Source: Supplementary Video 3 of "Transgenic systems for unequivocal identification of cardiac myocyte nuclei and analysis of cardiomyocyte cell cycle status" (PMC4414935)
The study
The authors made mice in which the nuclei of heart muscle cells (cardiomyocytes) carry a red label, and crossed them with CAG-eGFP-anillin mice, which report cell cycle activity, to build an assay for substances that change the cardiomyocyte cell cycle.

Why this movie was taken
It is part of the live video microscopy in that assay. The cells are most likely from dissociated ventricles of 2-day-old double transgenic mice, cultured and transfected with miR-199 or a control microRNA; which one applies here is not stated. Red: H2B-mCherry under the αMHC promoter, which marks cardiomyocyte nuclei and stays on the chromosomes through the cell cycle. Green: eGFP-anillin, whose place in the cell depends on cell cycle status; it can be in the nucleus or outside it, for example in contractile rings and midbodies. One panel, 28 frames; frame interval and scale are not given.

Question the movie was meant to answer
How do the chromosomes and the eGFP-anillin signal of a cardiomyocyte change over time, and what is the outcome for the cell?

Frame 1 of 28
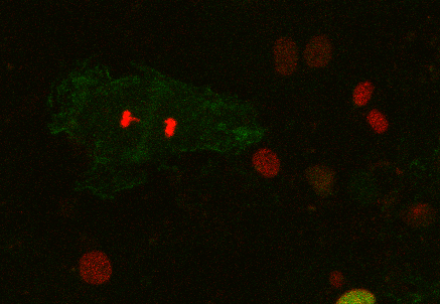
A cardiomyocyte from what is probably neonatal mouse ventricle is already dividing its chromosomes. H2B-mCherry marks two compact, separate chromatin masses inside one broad, spread cell, which fits late anaphase. A short arm of chromatin from one mass points toward the other, possibly a lagging chromosome arm.

Anillin is a scaffold that binds actin, myosin and septins. In cycling cells it is held in the nucleus during interphase, released when the nuclear envelope breaks down, and then gathered at the equator, where it helps build the contractile ring and later the midbody. Here most eGFP-anillin is spread through the cytoplasm and along the cell's edges, as expected once the envelope is gone. A faint, broad stripe already crosses the cell midway between the chromatin masses, so the equatorial zone is starting to assemble, although no furrow is visible.

The neighbouring nuclei are rounded and less condensed, as in interphase. Most carry little or no eGFP-anillin, which suggests they are out of the cycle, whereas one at the field's edge holds both labels and is probably cycling. Two close pairs could be binucleated cells or neighbours, since their borders are unlabelled.

Around birth, rodent cardiomyocytes often finish mitosis without separating. The test is therefore whether this cell closes a ring and splits, or keeps two nuclei.

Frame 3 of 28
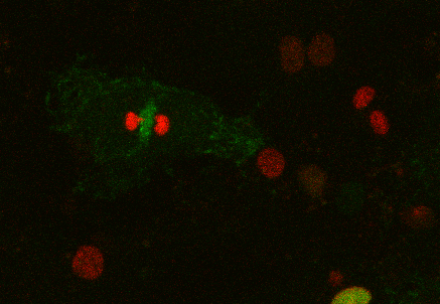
The cardiomyocyte has built a contractile ring and is closing it. The faint equatorial eGFP-anillin stripe first sharpened into a narrow band spanning nearly the full width of the cell body, midway between the chromatin masses. By now the band is shorter, thicker and brighter, as expected if actin and myosin tighten the ring and concentrate its scaffold. In other cells the anaphase spindle places this ring by activating RhoA at the equator, which is probably happening here. The outer cell margins do not yet show a clear indentation, so ring contraction is not proof of separation.

The H2B-mCherry masses have rounded and swollen, which fits chromatin decondensing in telophase. They have also moved back toward each other, losing about a third of their spacing since the first frame, and now flank the ring closely, perhaps as the spindle shortens or the cortex is drawn inward. The chromatin arm persists and now reaches the ring, so it could obstruct final separation, though no continuous bridge is visible.

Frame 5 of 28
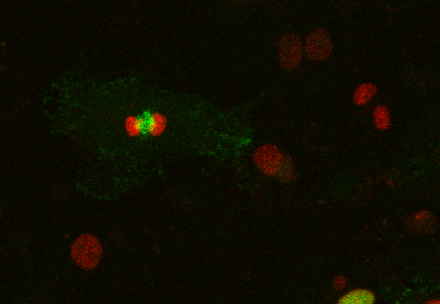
The cardiomyocyte has drawn its contractile ring down to a compact plug between the two daughter nuclei. The eGFP-anillin band has lost roughly a third of its length and become brighter and clumpier, as expected if continued constriction packs the scaffold toward a midbody-like structure. The cell's margins still show no deep furrow beside it. The ring may be closing while the spread cytoplasm stays joined around it, or new membranes there may simply be unlabelled.

The daughter nuclei have moved closer still instead of separating, and their H2B-mCherry has become broader and less intense, so decondensation continues. This close spacing is often associated with binucleation in cardiomyocytes, but does not yet decide the outcome. eGFP-anillin now overlaps the nuclei's inner faces. This could be the ring lying above or below them, or early re-import through a rebuilt nuclear envelope. The chromatin arm has shortened to a blunt stub on the side facing the ring and does not reach the sister nucleus. It is probably being drawn into its own nucleus as the chromatin decondenses, which makes a lasting chromatin bridge less likely.

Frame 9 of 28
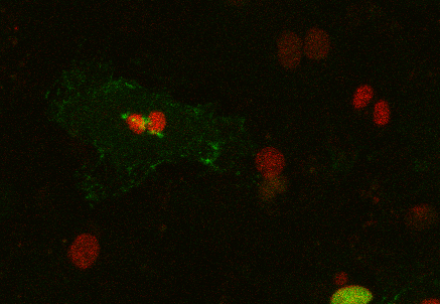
The cardiomyocyte is losing its division ring without having split, so binucleation now looks the likelier outcome. The eGFP-anillin plug first became lopsided and ragged, then broke into pieces: a small remnant between the nuclei, a spot on the far side of one nucleus and another beside its sister. A maturing midbody would normally stay compact between the daughters, so the earlier reading of packing toward a midbody now looks doubtful. Probably the ring lost its anchorage to the membrane, or RhoA activity fell, and its scaffold came apart.

The sister nuclei have rounded up and drawn closer, and one continuous cytoplasm still surrounds both. Streaks and patches of eGFP-anillin cross the nuclei without filling them, which favours ring remnants lying over or under them rather than re-import.

eGFP-anillin has meanwhile strengthened along the cell margins and in a patch near one end. Scaffold may be returning to the cortex there, or the edge may be contracting; its broad inward curve does not form a furrow between the nuclei.

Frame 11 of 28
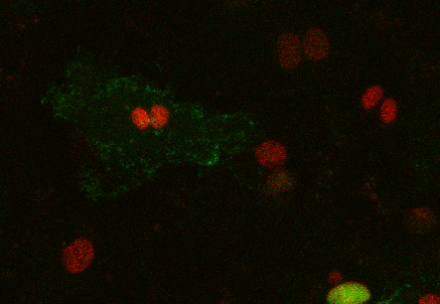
The cardiomyocyte has almost finished dismantling its division ring and still holds both nuclei in one cell, which strengthens the case for binucleation. The outlying eGFP-anillin fragments fade first, and the remnant between the nuclei then shrinks to a faint speck, with no compact midbody left behind. The scaffold has probably come off as RhoA signalling falls after mitosis. In other cells APC/C-Cdh1 also marks anillin for destruction at mitotic exit, so some may be degraded here, though a remnant could also have moved out of focus.

The sister nuclei now lie almost touching, with smooth, oval outlines, as expected for nuclei re-forming after mitosis. The bright streaks across them have gone, so those were probably ring remnants lying over or under them. What remains is a weak, even eGFP-anillin signal slightly above that of the cytoplasm, whereas the condensed chromatin in the first frame did not exceed its surroundings. The nuclear envelopes have therefore probably resealed and begun to import a little anillin.

At the cortex, eGFP-anillin remains in scattered patches. The patch near one end changes shape without clearly strengthening, and no furrow forms there or between the nuclei.

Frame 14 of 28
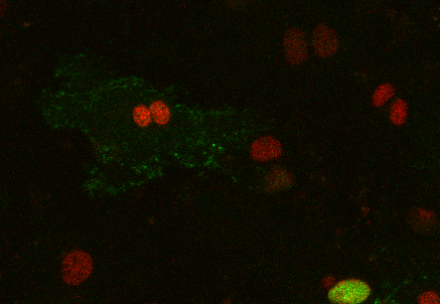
The cardiomyocyte has now cleared its division ring and settled as one cell with two nuclei, so binucleation is the best reading. The last eGFP-anillin speck between the sister nuclei is gone by the next frame and does not return, and no midbody or furrow replaces it. The nuclei stay pressed together with smooth, oval outlines and barely change in size, so the fast part of mitotic exit seems over.

Both nuclei now hold a weak, even eGFP-anillin signal, about one and a half times as bright as the nearby cytoplasm and easier to see now that the ring is gone. This fits rebuilt envelopes re-importing some of the anillin released at mitosis. The level is far below that of the strongly labelled nucleus at the field's edge, so most of the scaffold has probably been degraded or remains at the cortex. A weak signal this early cannot tell a new G1 phase from withdrawal from the cycle.

The remaining eGFP-anillin outside the nuclei lies mostly along the margins, where the patch near one end breaks into scattered dots. This probably reflects cortical actomyosin relaxing or reorganising rather than a second attempt at division. That weakens the earlier idea that this edge was contracting.

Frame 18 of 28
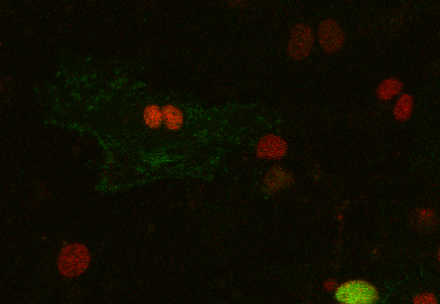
The cardiomyocyte stays one cell with two nuclei while its cortex goes on reorganising, which further supports failed cytokinesis. No eGFP-anillin band or midbody returns between the sister nuclei. They remain nearly touching and turn by about 15 degrees as a pair, with little change in size.

The bright eGFP-anillin dots near one end persist at first, then disperse, leaving finer and generally weaker signal along the cell. One inward-curving stretch of margin, beyond both nuclei, becomes traced by a bright line. By the current frame a patch of parallel streaks has appeared beside the nuclei, toward the nearby margin, and that margin now runs as a smooth, continuous edge. Anillin binds actin and myosin, so the streaks are probably scaffold on actomyosin bundles as the cell re-spreads, though a small focus shift could also bring a basal layer into view. They lie to one side of the nuclei, along the cell's length, so they do not look like a new division ring.

Both sister nuclei gain a little more eGFP-anillin, reaching about twice the brightness of the cytoplasm around them, while that cytoplasm dims. Continued import is therefore likely. The level is still a fraction of that in the strongly labelled nucleus at the field's edge, so re-entry into the cycle is not evident.

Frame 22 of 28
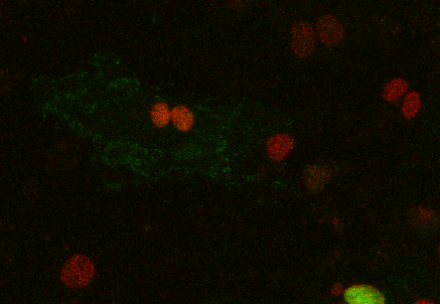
The binucleated cardiomyocyte is still losing eGFP-anillin from its cortex, while its two nuclei hold the low level they have already imported. The parallel streaks beside the nuclei break up into a diffuse mesh, and the bright inward-curving margin fades from about frame 20. This fits actomyosin bundles relaxing or turning over as the cell re-spreads, though bleaching or a small focus change may add to the dimming. A loose column of dots gathers toward one end, but both nuclei lie on the same side of it, so it is not a division ring.

The sister nuclei remain nearly touching, with no midbody between them, though their centres ease slightly apart. Their weak, speckled eGFP-anillin stands out more only because the surrounding cytoplasm keeps dimming; the nuclear level itself has stopped rising. Import of leftover anillin and its loss may now be in balance. The level stays far below that in the strongly labelled nucleus at the field's edge, so it does not show re-entry into the cycle.

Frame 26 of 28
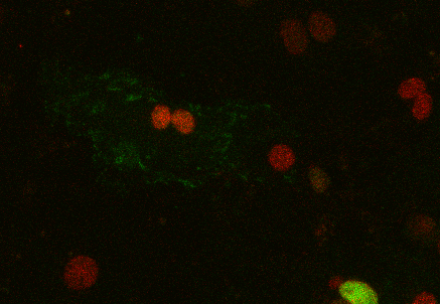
The cardiomyocyte has stayed binucleated and is only remodelling its cortex, so the failed division looks stable. The diffuse eGFP-anillin mesh beside the nuclei thins, while short dashes become clearer along the margins on both sides and a patch persists near one end. The remaining scaffold is probably shifting between actomyosin structures as the cell spreads, though a slight focus change could contribute. No band forms between the sister nuclei, which stay nearly touching, and the loose column of dots still has both nuclei on one side.

Their weak nuclear eGFP-anillin does not clearly rise, while the nucleus at the field's edge stays strongly labelled. This fits retained or re-imported anillin better than renewed cycling.

Among the neighbours, two nuclei that had a narrow gap come into contact and shift outward together. Shared movement supports one binucleated cell, but unlabelled borders leave adjacent cells possible. With neither nucleus condensing, this is nuclear repositioning, not mitosis.

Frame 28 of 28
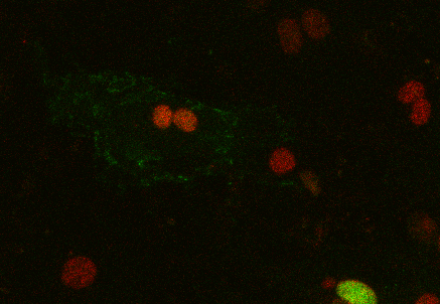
The cardiomyocyte ends the movie as one cell with two nuclei: its chromosomes segregated, but cytokinesis failed. The sister nuclei stay round and nearly touching, with even H2B-mCherry and no furrow, ring or midbody between them. Their weak eGFP-anillin does not clearly rise, so there is still no sign of a new cycle.

Only the cortex is visibly changing. The mesh beside the nuclei thins to a few bright spots, and short eGFP-anillin segments now trace the margin nearest the nuclei more continuously. A faint extension reaches outward at one end. Probably the remaining scaffold is following actomyosin as the cell adjusts its edges.

The ring assembled and tightened, then broke up instead of maturing into a midbody. The defect therefore probably lies in coupling the ring to the membrane or sustaining its contraction, though neither was measured. It also means that eGFP-anillin in a ring shows that a cardiomyocyte attempted division, not that it produced two cells.

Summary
Cardiomyocyte division needs the spindle to separate chromosomes and an actomyosin ring, scaffolded by anillin, to separate the cytoplasm. Here the first step succeeded and the second failed. At frame 1, H2B-mCherry marks two separated chromatin masses in late anaphase, while eGFP-anillin is spread through the cytoplasm and cortex with a faint equatorial stripe. The stripe sharpens by frame 2, and by frame 3 it has shortened and brightened, as expected of a constricting ring. By frame 5 it is a compact plug, and the nuclei are decondensing and moving closer together. By frame 9 the plug has broken into pieces; by frame 11 only a speck remains, and it is gone by frame 12. The sister nuclei then stay nearly touching in one cytoplasm to frame 28. They take up a weak eGFP-anillin signal from about frame 11, which levels off by about frame 17, while cortical anillin rearranges and generally fades. Ring attachment or sustained RhoA activity probably failed, but neither was measured. Frame numbers are the only times available.

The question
The chromosomes segregate and re-form two nuclei, but the cell does not divide: it becomes binucleated. eGFP-anillin moves from cytoplasm, cortex and a faint equatorial stripe (frame 1) to a contracting ring (frames 2–5), which fragments (frame 9) and disappears (frames 11–12). Weak signal remains at the cortex and in both nuclei to frame 28. No deep furrow or lasting midbody appears. In another movie of the same study (Supplementary Video 2), a cardiomyocyte with these labels does show a deep furrow and a compact, persistent midbody between nuclei that move apart, so their absence here is informative. The movie answers the question clearly for this cell from late anaphase onward, although the membrane is unlabelled, so binucleation is inferred from the shared cytoplasm. Earlier mitosis is missing, and one cell under an unstated treatment cannot show any effect of miR-199.

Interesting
1. The sister nuclei return toward each other while the ring is still present (frames 1–5), roughly halving their spacing. Weak spindle elongation or inward cortical pulling could promote binucleation. The movement is clear, the cause uncertain. Labelling microtubules and comparing cells that do and do not divide would test it.

2. One chromatin mass has an arm pointing toward its sister (frame 1). It reaches the ring by frame 3, shortens to a stub by frame 5 and then merges with its nucleus. Lagging chromatin might have obstructed the ring, but the arm withdraws before the ring fragments and no bridge is seen. The nucleus on that side is about 10% smaller in area at frame 14 but only about 3% smaller at frame 28, and total H2B-mCherry in the two nuclei stays within about 5%, so a large inequality in DNA is unlikely. Confidence is low, since this is probably one focal plane. Z-stacks, chromosome FISH and a bridge marker such as PICH could test it.

3. Both new nuclei hold more eGFP-anillin than most neighbours, but far less than the strongly labelled nucleus at the field's edge (from about frame 11 to frame 28). This could be leftover protein being re-imported or an early G1 state. The daughter nuclei of the dividing cell in Supplementary Video 2 also hold a weak signal, so it probably reflects mitotic exit rather than binucleation itself. The difference is clear, its meaning uncertain. Longer imaging with EdU and a FUCCI reporter, plus photobleaching, would help separate these.

